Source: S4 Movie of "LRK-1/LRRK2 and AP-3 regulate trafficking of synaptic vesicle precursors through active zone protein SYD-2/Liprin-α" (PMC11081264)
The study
The authors use touch receptor neurons of living C. elegans to ask how synaptic vesicle proteins and lysosomal proteins are carried out of the neuronal cell body, and compare wild type with mutants in trafficking and transport genes.

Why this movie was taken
It is one of a set of two-colour movies of different genotypes. This animal is an apb-3(ok429) mutant, affecting the beta subunit of the AP-3 clathrin adaptor complex. Single merged panel of the PLM neuron: cell body on the right, the first part of its process running left, so leftward is away from the cell body (anterograde). Green is SNG-1::GFP (synaptogyrin, a synaptic vesicle membrane protein); red is CTNS-1::mCherry (a lysosomal cysteine transporter); overlap looks yellow. L4 worm, anaesthetised with tetramisole. The two colours were taken one after the other, not simultaneously, at 1.3 frames per second for about 3 min (234 frames); playback is 20 frames per second. A scale bar is drawn but its length is not stated.

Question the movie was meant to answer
Where are the two markers in the process of this mutant, how do they move, and how do they relate to each other?

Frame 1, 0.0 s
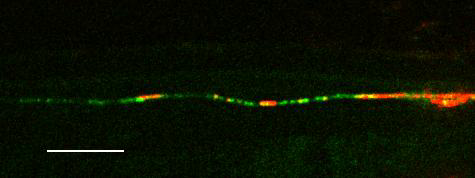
The PLM touch neuron builds membrane proteins in its cell body and exports them along a thin process packed with microtubules. In these neurons, kinesin-3 (UNC-104/KIF1A) is known to carry synaptic vesicle precursors outward, while dynein brings cargo back. Synaptic vesicle and lysosomal proteins share early trafficking steps, and the AP-3 adaptor helps sort them into carriers at the Golgi or endosomes. This animal lacks normal AP-3 β subunit, so the movie tests whether SNG-1 and CTNS-1 leave in separate or shared carriers, and whether those carriers move.

At the start, CTNS-1 fills much of the cell body, probably in densely packed lysosome-related compartments, and extends as a nearly continuous stretch into the first part of the process. One spot in the cell body is also rich in SNG-1. Farther out, SNG-1 occupies a chain of small puncta, several containing CTNS-1 as well. Two larger, elongated CTNS-1 compartments lie along the process: the nearer contains or touches SNG-1, and the farther has SNG-1 adjoining its distal end. Beyond them, only SNG-1 is evident.

Lysosomal protein has therefore entered the process, partly overlapping SNG-1. One frame cannot show motion, and because the channels were captured sequentially, a moving shared carrier could look like two neighbours.

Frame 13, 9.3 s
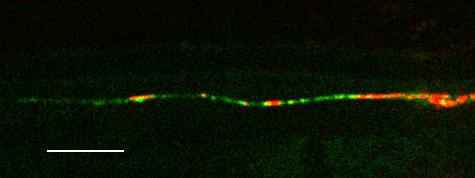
The process is moving cargo in both directions, and some of it carries both markers. Of the two small SNG-1/CTNS-1 puncta between the large compartments, the farther moves outward mainly between about 1.5 and 4.6 s, then pauses, while the nearer shifts toward the cell body in steps. Opposite movement by neighbours rules out simple drift of the worm. Because overlap persists at the outer punctum while it is paused, sequential imaging cannot easily explain it, so the two proteins probably share a carrier or ride tethered ones. Stop-and-go travel fits motors attaching and stalling, probably kinesin-3 outward and dynein inward, though neither is labelled.

The large compartments stay nearly still until about 6 s. Then the farther CTNS-1 compartment slides outward and overlaps the SNG-1 it had adjoined, while the nearer one edges inward. The former suggests separate, closely apposed membranes rather than one mixed compartment.

In the cell body, CTNS-1 compartments rearrange and a gap opens, while the SNG-1-rich spot persists.

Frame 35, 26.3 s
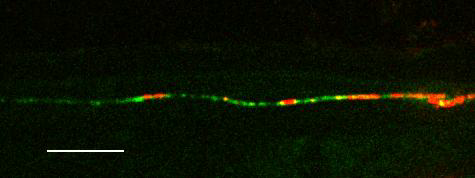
Lysosomal cargo in this mutant process now moves in both directions. The paused SNG-1/CTNS-1 punctum reverses and runs inward until about 15 s, pauses, then creeps on. The farther CTNS-1 compartment also turns back and slides off its SNG-1 neighbour, which stays behind, strengthening the case for apposed rather than mixed membranes. The nearer compartment first shifts slightly outward, then creeps inward from about 15 s. The outer end of the CTNS-1 stretch near the cell body instead advances outward by about a fifth of the scale bar, toward them. A more distal SNG-1 spot stays in place, so this is not worm drift. Dynein and kinesin probably drive the inward and outward runs, with reversals suggesting opposing motors on the same cargo.

The other dual-marker punctum is no longer separate by 12 s and may have joined the nearer compartment. From about 21 s, a punctum carrying both markers emerges on that compartment's cell-body side and moves inward, either passing it or budding from it. From the same time the CTNS-1 stretch near the cell body resolves into segments, consistent with several elongated compartments packed end to end.

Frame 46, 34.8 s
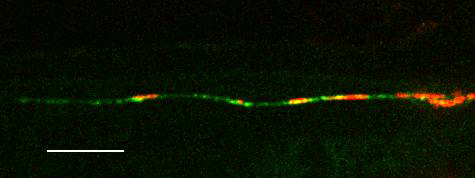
Lysosomal compartments move independently along the process, and several reverse. From about 31 s the far CTNS-1 compartment heads outward and overlaps its SNG-1 neighbour again. The outermost segment of the stretch near the cell body continues outward as a whole, its inner end now following, and so opens a gap where SNG-1 persists but little CTNS-1 is seen. Between them, the nearer large compartment creeps inward, and the dual-marker punctum beyond it moves inward more quickly after about 29 s. Such local reversals suggest that each compartment's motors or attachments are regulated separately, probably with kinesin and dynein on the same membrane.

The punctum on the nearer compartment's cell-body side turns back outward, reaches the compartment at about 30–32 s and is no longer distinct by 34.8 s. SNG-1 overlap along that compartment increases meanwhile. Docking, fusion or crowding in the narrow process could explain this; the return shows that separation was not a lasting departure.

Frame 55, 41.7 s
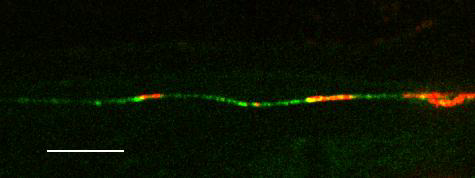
Two lysosomal compartments converge and meet in the proximal process. The detached segment nearest the cell body keeps moving outward until about 39 s, while the nearer large compartment holds until about 37 s and then moves inward; by 38.6 s they touch. The pair then shortens, with SNG-1 overlap concentrated toward its outer end. A faint boundary between the CTNS-1-rich regions remains, so docking or overlap is at least as likely as fusion. The convergence widens the gap next to the cell body, where SNG-1 persists almost without CTNS-1, so some SNG-1 membrane is still separate in this mutant.

The small CTNS-1/SNG-1 punctum travels inward, faster after 40 s, and passes a brighter SNG-1 spot that stays behind. The far compartment pauses over its SNG-1 neighbour, then slides inward off it by 41.7 s. This repeated overlap and separation again favours apposed membranes. Dynein probably drives the inward runs, but opposite motion elsewhere argues for separate control of each carrier.

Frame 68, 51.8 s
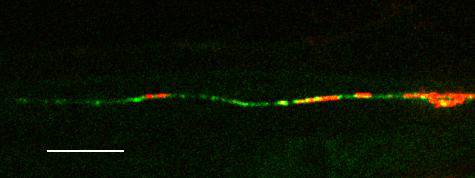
The two lysosomal compartments that met in the proximal process slide past each other and separate, which argues against lasting fusion. They overlap further, giving a thicker CTNS-1 region at about 43–45 s. That thick region then travels inward along the longer compartment and leaves its inner end by 50.2 s as a compact CTNS-1 compartment with little SNG-1. The longer one keeps much the same length as the segment that came out from the cell body side, carries SNG-1 along much of it and continues outward. The inward and outward runs that preceded the meeting are thus both conserved, favouring travel on parallel microtubules driven by dynein and kinesin over a rebound. SNG-1 that had overlapped the inward-moving compartment stays with the longer one, through exchange or because it was only apposed.

A dimmer carrier with both markers leaves the inner side of the pair at about 42–43 s and runs toward the cell body, ahead of the compact compartment.

The small dual-marker punctum farther out continues inward, fastest from about 46 to 50 s, then nearly stops next to SNG-1 membrane just ahead of the longer compartment. The far compartment creeps inward while its SNG-1 neighbour stays behind.

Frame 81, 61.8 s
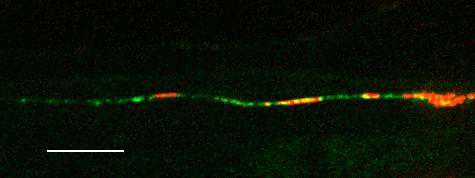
The longer SNG-1/CTNS-1 compartment keeps moving outward, slowly and steadily. The small dual-marker punctum ahead of it, which had been travelling inward, has reversed and now moves outward at nearly constant spacing. The two may be tethered, or the larger compartment may be pushing membrane ahead of it in the narrow process; separate kinesin-driven runs are also possible. Both markers stay together on both structures as they move, strengthening the case for shared membranes in this mutant.

Behind them, a small carrier with both markers is first distinct at 57.2 s near the compartment's inner end. It runs inward about three times faster than the compartment moves outward, and is no longer separate from the compact CTNS-1 compartment by 61.8 s. SNG-1 overlap at that compartment's outer end then looks stronger, so small carriers may move SNG-1 between compartments by fusion, though docking would look similar. The carrier may have budded from the longer compartment or slid past it.

The far CTNS-1 compartment moves inward mainly after 57 s, again leaving its SNG-1 neighbour behind.

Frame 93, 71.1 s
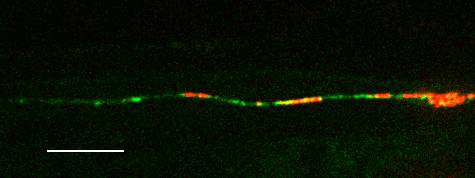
The far CTNS-1 compartment now makes its longest sustained inward run, probably driven by dynein. It moves at a fairly even pace and covers about a third of the scale bar, while the SNG-1 neighbour it used to overlap stays in place. It remains two-lobed, as it has been since at least about 46 s, and the lobes travel together, so it is probably either one constricted compartment or two tethered ones.

The longer SNG-1/CTNS-1 compartment and the dual-marker punctum ahead of it both move outward until about 66–68 s, then turn inward. The shared reversal fits a loose tether or a common local influence. However, the gap between them widens before narrowing again, which argues against the larger compartment simply pushing the punctum. By 71.1 s SNG-1 lies mostly in the larger compartment's outer part, so its membranes may be only partly mixed.

The compact compartment slows after about 66 s. SNG-1 now lies mainly just beyond its outer end, which weakens the earlier suggestion of fusion and favours docking.

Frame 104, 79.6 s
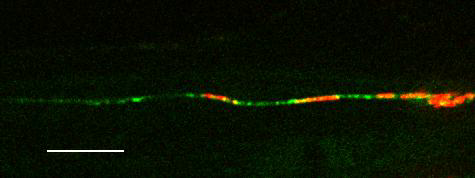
The small dual-marker punctum separates from the longer SNG-1/CTNS-1 compartment, weakening the tether suggested earlier. The punctum turns outward, slowly at first and faster after about 74 s, while the longer compartment continues inward in small steps. Kinesin probably drives the punctum and dynein the longer compartment. The punctum keeps both markers after another reversal, again supporting a shared carrier.

The far CTNS-1 compartment continues inward and covers about another quarter of the scale bar. It nearly meets the oncoming punctum by 79.6 s, when SNG-1 overlap is clearer at its inner end. This could be the start of docking or of passing; fusion is not shown. An SNG-1-rich spot is also distinct just beyond its outer end by then, perhaps a carrier that slid past or membrane left behind.

SNG-1 overlap in the longer compartment is now weaker and confined mainly to its outer part. The compact compartment barely moves, which again argues against worm drift, but a small carrier with both markers stands off its outer end from about 73 s and is back against it by about 79 s, a brief excursion that fits loose docking.

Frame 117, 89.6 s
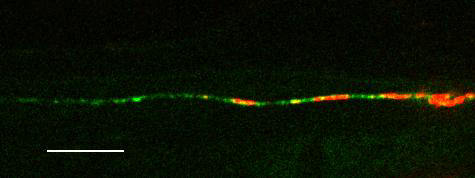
The small dual-marker punctum and the far CTNS-1 compartment pass each other, settling the encounter left open earlier in favour of passing over lasting docking. SNG-1 overlap shifts from the compartment's inner end at 81.1 s to its outer end by 85 s, and by about 86 s the punctum is separate beyond it, still moving outward with both markers. The compartment meanwhile travels inward by about a third of the scale bar. The two probably slide along neighbouring microtubules, with kinesin and dynein respectively. The punctum comes out somewhat dimmer in both markers, with about the same balance between them, so there is no sign that it selectively gave up SNG-1; the SNG-1 along one side of the compartment is more simply other membrane it overlaps.

The longer compartment creeps inward. By 89.6 s a spot with both markers stands apart at its outer end, consistent with fission or with a tethered carrier left behind. The compact compartment meets the CTNS-1 stretch near the cell body by 82.7 s; they may be touching or fusing.

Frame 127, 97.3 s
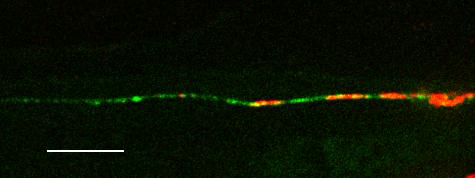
The neuron sends a second small carrier outward to meet the inward-moving far compartment. The dual-marker spot that had separated from the longer compartment moves outward, slowly until about 92 s and then faster, so it is a mobile carrier rather than a passive remnant. The far CTNS-1 compartment meanwhile travels inward by about a quarter of the scale bar. They meet near 95 s, and SNG-1 overlap then shifts from the compartment's inner end through its middle to its outer end by 97.3 s. This resembles the earlier passing sequence and fits travel on neighbouring microtubules, although the carrier has not yet emerged, so docking remains possible.

An SNG-1-rich stretch with little CTNS-1 remains where the carrier left, showing that separate SNG-1 membranes persist. The first punctum continues outward with both markers, in about the same proportion as before its encounter. The longer compartment advances inward mainly before about 95 s, then nearly stops. From about 90 s another small carrier with both markers leaves the compact compartment's outer end and drifts outward toward the longer one, so this compartment too exchanges or releases small carriers.

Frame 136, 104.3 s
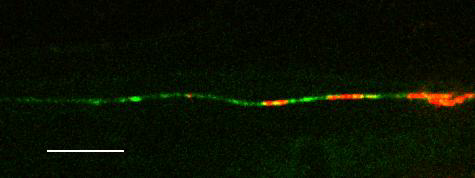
The neuron is returning lysosomal membrane to its cell body. The compact CTNS-1 compartment creeps inward until about 100 s, then speeds up and meets the cell body's CTNS-1 compartments by about 103 s, probably driven by dynein. A smaller CTNS-1/SNG-1 structure ahead of it reaches the cell body first, by 99.7 s. Contact does not prove fusion.

An SNG-1-rich structure with some CTNS-1 leaves the compact compartment's outer end at about 99 s, following the carrier that left earlier, and moves outward to the inner end of the longer compartment, which barely shifts. This separation supports the earlier reading of docking or overlap rather than stable mixing.

The first outward punctum pauses near 100 s, then reverses inward with both markers. The far compartment moves inward until about 102 s, then edges back outward. At about 98–100 s a dimmer tip with both markers trails from its outer end, but by about 102 s this is drawn back along the compartment instead of breaking free. The second carrier therefore did not complete a pass; it was probably docked or overlapping and carried back. The stationary distal SNG-1 spot argues against drift.

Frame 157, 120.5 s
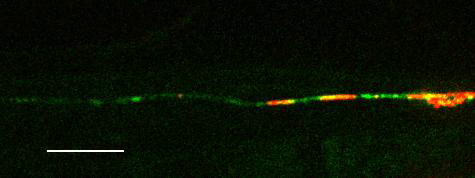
The neuron keeps its two large lysosomal compartments almost parked while smaller dual-marker carriers move between and beyond them. The first punctum continues inward until about 107 s, holds until about 115 s in a stretch without a bright SNG-1 spot, then runs outward with both markers, fastest after 117 s, over about a quarter of the scale bar. Kinesin probably takes over from dynein again.

At 106.6 s SNG-1 overlap appears at the far compartment's inner end. By about 109 s a spot with both markers stands apart there, then moves inward to the longer compartment's outer end by about 117 s. It is probably the second outward carrier returning, which fits its failure to emerge on the other side, though a newly budded one is possible. At the longer compartment's other end, a small carrier with both markers leaves at about 113 s, moves a short way toward the cell body and stays apart.

The compact compartment merges into the cell body's CTNS-1 outline by 106.6 s. The SNG-1 rise there at 120.5 s, as both markers dim distally, is too abrupt for synthesis and probably reflects a focus change.

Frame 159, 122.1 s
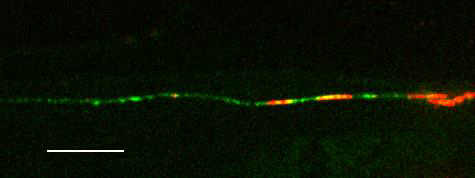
The neuron's SNG-1 distribution has not really changed. SNG-1 fades in the cell body by 122.1 s while becoming clearer along the distal process, reversing the previous pattern within about 1.6 s. That is far too fast for protein removal or delivery over this distance, and faint CTNS-1 in the distal process dims and recovers with it, so it supports a focus change. CTNS-1 compartments in the cell body also look rearranged, with a wider gap between them, but a focal shift could contribute to that too.

Transport continues on a small scale. The first punctum keeps moving outward, probably on kinesin, and shows SNG-1 with CTNS-1 clearly again as focus returns, so its brief dimming was optical and not a loss of membrane protein. The longer compartment edges outward, mainly before 121.3 s, while the far compartment and the distal SNG-1 spot hardly move, which argues against drift. Between the longer compartment and the cell body, the small carrier that left its inner end still stands apart, next to SNG-1 with little CTNS-1, so some SNG-1 membrane remains separate in this mutant.

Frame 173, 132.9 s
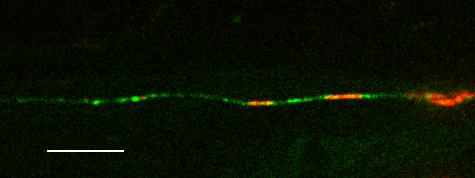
The neuron moves lysosomal membrane in opposite directions again. The far CTNS-1 compartment reverses outward, slowly at first and faster after about 127 s, covering roughly a quarter of the scale bar. As it leaves, much of the SNG-1 at its inner end stays behind as a separate SNG-1-rich stretch, with a gap clear by 131.3 s. Much of that overlap was therefore apposed membrane, although SNG-1 spots that travel with the compartment could be shared.

The longer compartment instead shifts inward, mainly between 123.6 and 129 s, then stops. The small carrier that had stood off its inner end since about 115 s comes back to meet it, rejoining by about 129 s, so that departure was a temporary excursion. SNG-1 overlap along the compartment weakens meanwhile, perhaps as other membranes slide off. Kinesin and dynein probably drive the opposite runs.

The first dual-marker punctum runs outward until about 127.5 s, stalls just short of a stationary SNG-1 spot, then adjoins it by 132.9 s. Such membrane could crowd the path, but the punctum held longer at 107–115 s with no bright SNG-1 spot nearby, so the match may be chance.

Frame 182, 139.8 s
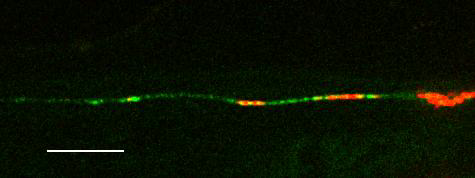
The neuron sends small carriers off both ends of its longer lysosomal compartment. From about 136 s, signal carrying both markers extends beyond each end while the CTNS-1-rich body barely moves. By 139.8 s the inner carrier stands apart, heading toward the cell body as an earlier one did, and the outer one lies at a nearby SNG-1 spot. They may have budded off, or be carriers that had overlapped the compartment and are now sliding away, probably on dynein and kinesin respectively.

Farther out, the first punctum seems to cross the stationary SNG-1 spot. Its CTNS-1 lies on the cell-body side at 132.9 s, overlaps SNG-1 at about 134–136 s, and lies on the outer side by 139.1 s. This slow passage favours a temporary pause over stable fusion, though full separation is not yet visible.

The far compartment continues outward but slows after about 135 s. Faint CTNS-1 beside the cell body fades out where it lies within about 1.5 s, without drawing inward, while SNG-1 along the process also dips briefly; this is better explained by a focus change than by retraction.

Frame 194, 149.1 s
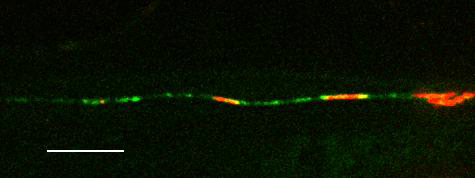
The small inner carrier that left the longer compartment turns out to make only a brief excursion, the second such trip there after the one of about 113–129 s. It edges toward the cell body until about 143 s, reverses, and rejoins the compartment's inner end by about 146 s, where SNG-1 overlap then brightens. The outer carrier is back against the other end by about 141.5 s and no longer distinct. The compartment itself barely moves, so these carriers may be loosely docked or tethered, shuttling on kinesin and dynein; fusion is not shown.

The far CTNS-1 compartment slides outward by about a third of the scale bar, faster after 146 s, probably on kinesin. SNG-1 overlap shifts from its outer part to its inner end yet stays at nearly the same place along the process, as expected if the compartment is sliding past apposed SNG-1 membrane.

The first punctum clears the SNG-1 spot by 142.9 s, so the contact was temporary. It carries both markers outward until about 146 s, then stalls beside the next SNG-1 spot. Crowding there is possible, but its earlier hold away from such spots means that stalls do not require them.

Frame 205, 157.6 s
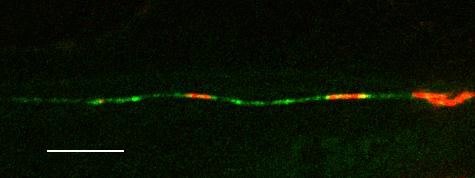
A small carrier again makes a short excursion from the longer compartment's inner end, the third so far, strengthening the idea that carriers shuttle while loosely docked there. It slides toward the cell body until it stands apart at 152.2 s with both markers, then returns and rejoins the compartment by about 157 s. The compartment hardly moves, so a tether that lets dynein and kinesin pull back and forth is possible, though repeated fission and fusion cannot be excluded, nor can it be shown that one carrier makes every trip.

The far CTNS-1 compartment runs outward at a fairly even pace, covering about a third of the scale bar, probably on kinesin. SNG-1 overlap at its inner end fades as it leaves. Behind it, an SNG-1-rich spot with little CTNS-1 also advances outward, faster than the compartment, and the gap narrows. If this is one spot throughout, this mutant still moves some SNG-1 in carriers largely free of CTNS-1.

The first dual-marker punctum stays stalled beside its SNG-1 spot. A microtubule end is another possible cause: in other C. elegans axons synaptic vesicle precursors pause there (PMC7873188).

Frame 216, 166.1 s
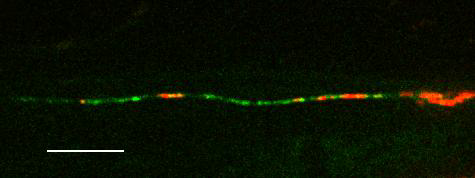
The neuron releases small dual-marker carriers from its longer lysosomal compartment. By 160.7 s a carrier with both markers stands apart at the compartment's outer end; it then runs outward, covering about a quarter of the scale bar. A second CTNS-1-containing piece separates behind it by 166.1 s, and an SNG-1-rich one with some CTNS-1 again stands off the inner end. The CTNS-1-rich body shortens, as expected if it was a cluster of overlapping carriers, or if carriers are budding off.

A dim CTNS-1 compartment edges slowly outward from the cell body, with a gap clear by about 164 s. It may be the compact compartment leaving again, or the nearby CTNS-1 that faded at about 133 s coming back toward focus; the steady advance of its outer end suggests that some of this is real movement.

The first punctum leaves its stalling place and crosses the SNG-1 spot at about 162 s, continuing outward. The far compartment also moves outward, slowing slightly, probably on kinesin. Behind it, SNG-1 with little CTNS-1 advances separately until about 164.5 s, strengthening the case that some SNG-1 still travels apart.

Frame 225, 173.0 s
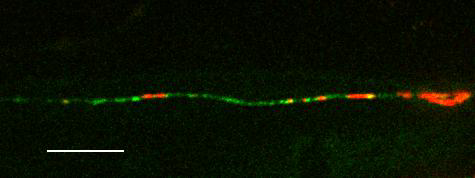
The neuron's CTNS-1-containing carriers start and stop outward runs on their own schedules. The far compartment creeps until about 171 s and then speeds up, covering about a fifth of the scale bar in all and almost reaching the stationary SNG-1 spot ahead. SNG-1 overlap retreats from its inner half to its inner tip, as expected if it slides off apposed membrane. The first punctum, still carrying both markers, also barely moves until about 171 s and then runs outward, probably on kinesin. The unmoving spot between them excludes drift. The SNG-1-rich patch behind the far compartment breaks into dimmer spots, so its separate travel can no longer be followed.

The longer compartment shifts slightly inward until about 171 s and meets its inner SNG-1-rich neighbour, again consistent with loose docking. From about 171.5 s, the piece off its outer end divides: a CTNS-1-containing part with some SNG-1 runs outward while the rest stays. This could be fission or two overlapping carriers separating.

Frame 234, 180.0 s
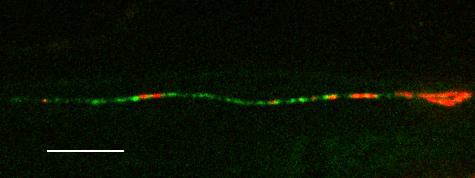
The neuron keeps sending small dual-marker carriers outward while other membranes turn back beside them. The first punctum runs steadily outward, slowing slightly, over about a quarter of the scale bar, and still carries both markers. The carrier off the longer compartment's outer side, with both markers, also moves outward after about 175 s, probably on kinesin. The CTNS-1-containing piece that had split off behind it approaches, stalls, then reverses after 176 s and passes an SNG-1 spot inward, probably on dynein. This opposite motion within a short stretch again points to separate control of each carrier.

The longer compartment edges inward after about 176 s, and SNG-1 with some CTNS-1 at its inner tip slides off toward the cell body, as expected for docking rather than fusion. The far compartment creeps outward and begins to overlap the stationary SNG-1 spot. The gap between the cell body and the CTNS-1 compartment outside it widens until about 176 s and then narrows without closing, so that compartment stays distinct as it creeps outward. Shared carriers and separate SNG-1 membranes thus persist together in this mutant.

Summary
The PLM neuron exports membrane proteins from its cell body and moves them both ways along a microtubule-filled process. Kinesin-3 (outward) and dynein (inward) probably power this, but neither is labelled. In this AP-3 mutant, elongated CTNS-1 compartments and small carriers, many also holding SNG-1, pause and reverse independently past nearly stationary SNG-1 spots, which excludes worm drift. A short inward-moving and a longer outward-moving compartment met near 39 s, overlapped and slid past each other by 50 s. The short, compact one then crept inward and merged into the cell body's CTNS-1 outline by about 106 s; a dim CTNS-1 compartment stood apart there from about 164 s. The far compartment ran inward mainly from 57 to 102 s, then outward from about 123 s, ending beside the SNG-1 spot it had started from. A dual-marker punctum passed it at 81–86 s, crossed one SNG-1 spot by 143 s and another near 162 s, and was still moving outward at 180 s. A second carrier met the far compartment at 95 s but did not pass it, and probably returned. The longer compartment repeatedly released small carriers, most of which came back at its inner end (113–169 s).

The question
The movie answers this partly. CTNS-1 enters the process and is strongest near the cell body, while SNG-1 extends throughout (0.0 s). Both markers move in both directions with pauses, and small puncta keep both through pauses, reversals and passing (9.3, 61.8, 79.6, 89.6 s), so some carriers are probably shared. Other overlap is only apposition: the far compartment slides off SNG-1 that stays behind (26.3, 71.1, 132.9 s). Some SNG-1 stays largely free of CTNS-1, both stationary and moving (97.3, 157.6 s). Sequential channels, focus changes near 120 and 133 s and crowding prevent exact scoring. The wild-type movie of the same set also shows moving dual-marker puncta, so sharing alone is not a mark of AP-3 loss. Its CTNS-1 compartments are mostly short, about a tenth of a scale bar, against about a third here, but one animal each, different display settings and perhaps different parts of the process make this a lead only.

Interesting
1. *Stalls with and without SNG-1 spots.* The punctum stalled near two almost stationary SNG-1 spots and then crossed both (127–143 s, 146–162 s), but it also held at 107–115 s where no bright spot lay. Stationary cargo can stall other carriers in axons (PMC6823667), and synaptic vesicle precursors pause at microtubule ends in a C. elegans motor axon (PMC7873188); either could apply. Sure of the stalls, unsure of the cause, from one punctum. Test: label microtubule ends and map pauses across many animals.

2. *Shuttling at the longer compartment.* Small carriers left its inner end and returned four times (about 113–129, 137–146, 151–157 and 162–169 s), suggesting a tether or repeated fission and fusion. Sure of the motion, unsure whether it is one carrier and of the mechanism. Test: faster simultaneous two-colour imaging, photoconversion of CTNS-1 in one compartment to detect exchange, and electron microscopy.

3. *Long round trip of a lysosomal compartment.* The far compartment travelled about one and a half scale bars inward, then back to its original SNG-1 neighbour. One membrane probably carries both motors and switches between them; the return site may be chance. Sure of the trip, less of the cause. Test: tag motors and repeat in kinesin-3 and dynein mutants.

